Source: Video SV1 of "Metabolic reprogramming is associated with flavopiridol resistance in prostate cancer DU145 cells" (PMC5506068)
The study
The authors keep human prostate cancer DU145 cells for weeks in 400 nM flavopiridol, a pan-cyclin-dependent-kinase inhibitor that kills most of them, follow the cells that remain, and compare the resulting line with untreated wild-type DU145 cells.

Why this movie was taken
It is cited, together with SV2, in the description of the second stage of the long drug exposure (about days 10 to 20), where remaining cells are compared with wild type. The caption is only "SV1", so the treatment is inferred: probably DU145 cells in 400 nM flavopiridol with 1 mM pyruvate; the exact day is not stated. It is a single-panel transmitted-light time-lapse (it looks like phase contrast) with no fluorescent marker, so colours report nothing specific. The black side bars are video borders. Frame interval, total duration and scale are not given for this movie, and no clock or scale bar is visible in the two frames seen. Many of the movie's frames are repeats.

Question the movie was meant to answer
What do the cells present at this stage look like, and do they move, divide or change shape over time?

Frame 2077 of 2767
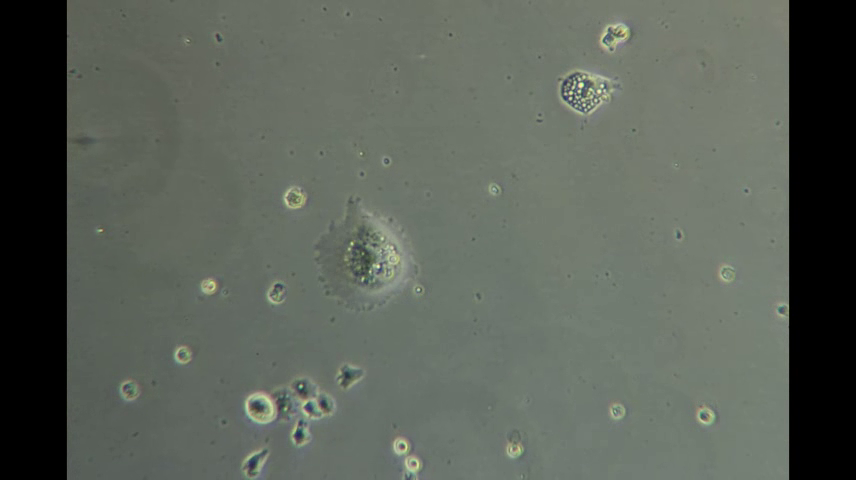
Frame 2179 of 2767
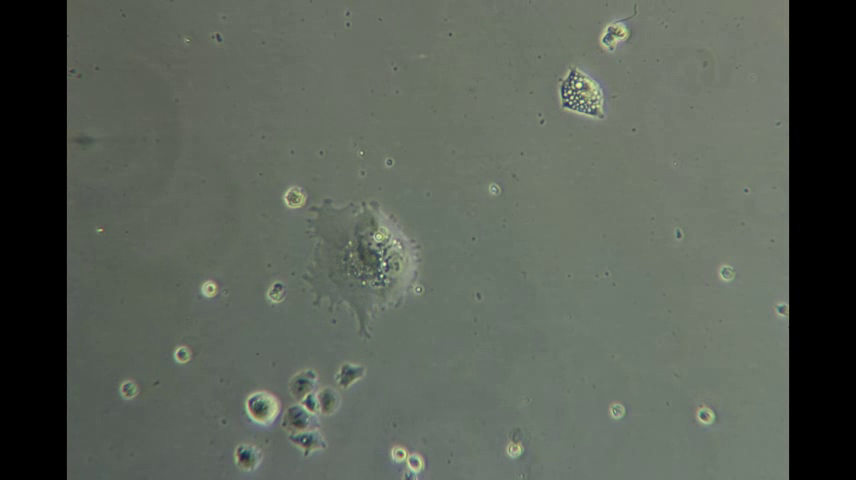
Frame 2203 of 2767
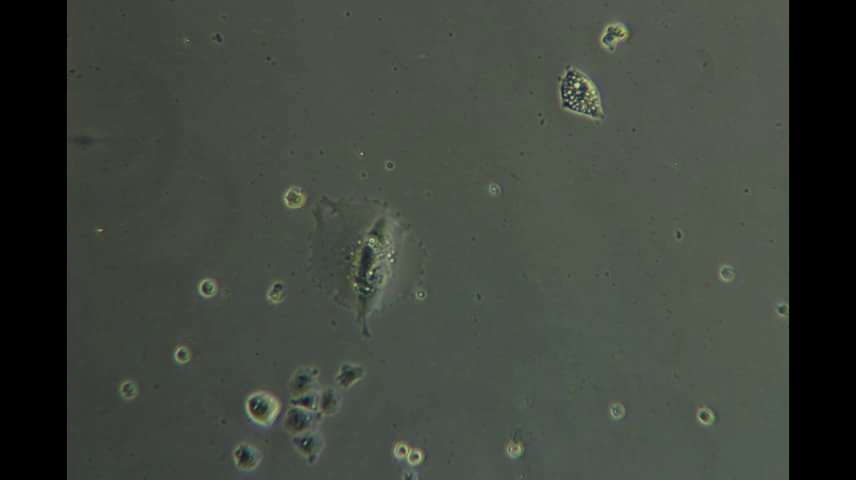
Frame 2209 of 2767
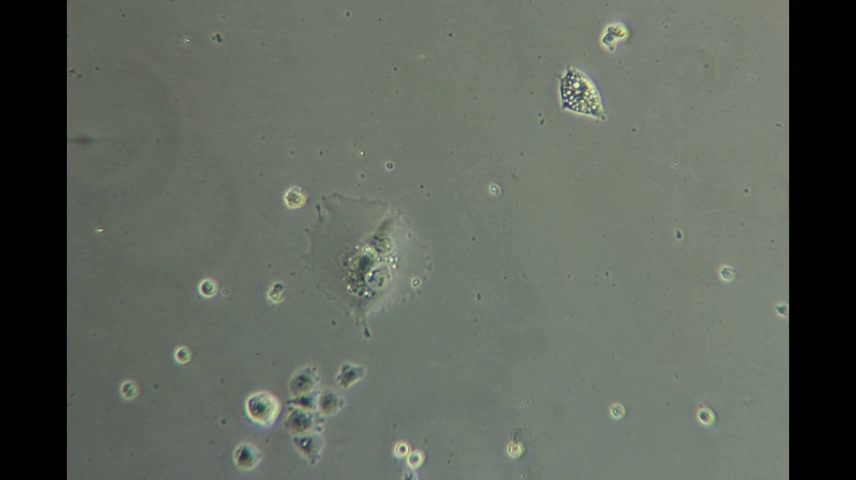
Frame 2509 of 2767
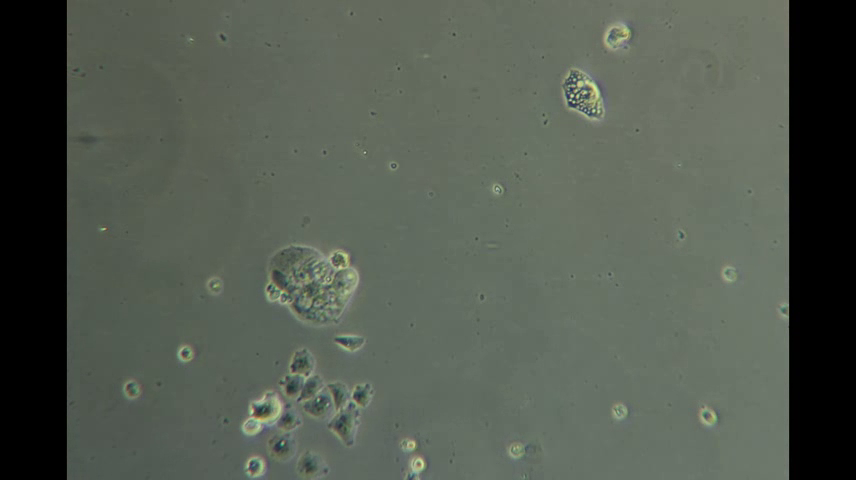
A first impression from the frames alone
The cluster divides in rounds, regains size and shows no obvious slowing. Seen: three cells become six (about 1941-2041), then twelve (2336-2486), and further divisions follow. Two sisters divide nearly together about 365 frames after birth. Daughters respread to sizes broadly like those of earlier members instead of halving each round. Inference: these cells are growing as well as cycling, so effective CDK and transcription block is weak or bypassed in them, while nearby round cells stay static. A shared clonal state is likely but not proven.

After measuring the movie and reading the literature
A few surviving cells keep growing and dividing
In one cluster in a culture reported to be kept in a cell-cycle-blocking drug, three small prostate cancer cells become six and then twelve, three of those twelve divide again before filming ends, and one of the twelve stays rounded and looks unhealthy.

What could not be tested comes first. Nothing in the movie shows whether active drug was present, so the idea that CDK and transcription block is weak or bypassed in these cells is inference. 'No obvious slowing' is also untested: of twelve third-generation cells, three divide, one fails and eight are still undivided when filming ends. There is one cluster and no clock.

The divisions themselves are real. Beneath the third giant cell, three small flat cells settle out of a clump at 1641-1661. All three round up and split with a visible furrow, at about 1951, 2036 and 2041. All six daughters divide between 2336 and 2481, and three of the twelve granddaughters divide before the end. One sister pair does so about 360 and 375 frames after birth; other pairs differ by 15 to 70 frames.

The cluster also grows. Total spread area roughly triples while scored cells go from three to eleven, and mean area per cell falls about 15-20%. The outlines include phase halo and leak between neighbours, so this rejects halving but does not measure size precisely, and SV2 gave no size control.

Not every daughter is healthy. One daughter of A2 remains small, round and vesicular for 360 frames, and its sister stays rounded for about 130 before spreading.

The probable wild-type film, SV2, shows the same kind of rounds, averaging about 298 file frames over six tracked cycles against 398 here. If playback were equal, which is unknown, the SV1 cells would be about one third slower. That runs against normal pace and fits the paper's 'slow-cycling'.

The best explanation is ordinary: rare cells able to proliferate under the stated drug are growing out. The paper says survivors begin dividing around day 20 in continuous 400 nM flavopiridol, and its Figure 1 shows small groups from about that time. SV1 is cited for a stage described as dormant, yet this cluster makes twelve divisions; its day is unstated, so the film may simply run into the next stage. Loss of active drug during filming is not excluded, and static round neighbours may be dead.

The nearest result is the source paper itself. In leukaemia cells, acquired flavopiridol resistance preserves polymerase Ser2 phosphorylation, so the mechanism is plausible but unmeasured. Clonality is unproven because the founders' births are not seen.

The decisive test is to film survivors with freshly replaced, assayed drug and a recorded clock, then stain the same cluster for phospho-Ser2 polymerase and phospho-Rb. Preserved signal in dividing cells only would support bypass; loss of drug activity would make this simple recovery.

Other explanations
1. Drug depleted, washed out or decayed while filming, with ordinary recovery: about 20%. For: no clock, dose label or medium record, and brightness jumps could mark handling. Against: the Methods state 400 nM maintained; neighbouring round cells stay static, but these may be dead and are no control. Not excluded by pixels.
2. Unaffected or contaminating wild-type-like cells: about 5%. For: shape and division resemble SV2. Against: sparse field with vacuolated giants and debris.
3. Size-reducing divisions on stored material: about 3%. For: mean area falls 15-20%. Against: halving is rejected, and the last set is younger in its cycle.
4. Cells arriving rather than dividing: under 2%. Against: furrows seen directly.
5. Offspring of the giant: not supported. The three founders emerge from an existing clump at 1641-1661 away from the giant. Shared clonal origin is undetermined because their births are not filmed.

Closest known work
Nearest: PMC5506068 (source, opened). Same cells and drug; reports that survivors resume dividing under drug. What is left as new is small: one cluster's division times and area, one failed granddaughter, and the fact that a film cited for a dormant stage contains 12 divisions.
PMC4413609 (opened): leukaemia cells with acquired flavopiridol resistance, viable at 500 nM, keep RNA polymerase II Ser2 phosphorylation under drug, with raised CDK9 activity and Mcl-1 stability. Same drug and suggested mechanism; different cell type, no lineage imaging in the passages read.
PMC12469175 (opened): time-lapse lineages in cisplatin-treated HCT116 and U2OS show fate correlated among related cells and inherited over 2-3 generations before drug. Different drug and cells.
PMC6199859 (abstract only): staurosporine-induced giant A549 cells restart division after drug removal; differs because division follows withdrawal.

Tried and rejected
Conversion to hours: SV3's playback rate, assuming about 30 frames per second, would make a cycle about 5.5 h, implausible for these cells, so only file frames are given. Repeat structure: high-pass differences in SV1 show no clear period, while SV2 is clearly two-level; the two films may therefore be encoded differently, which weakens their comparison. Simple contrast threshold for areas merged the cluster with its halo; the seeded watershed is better but still leaks, with single-cell values from about 550 to 3750 px. Slowing between generations: underpowered and censored. Mitosis length as an internal clock (about 10 frames in SV1, about 6 in SV2): too coarse at this sampling. SV2 areas were not measured, so there is no size control. Literature searches: checks.

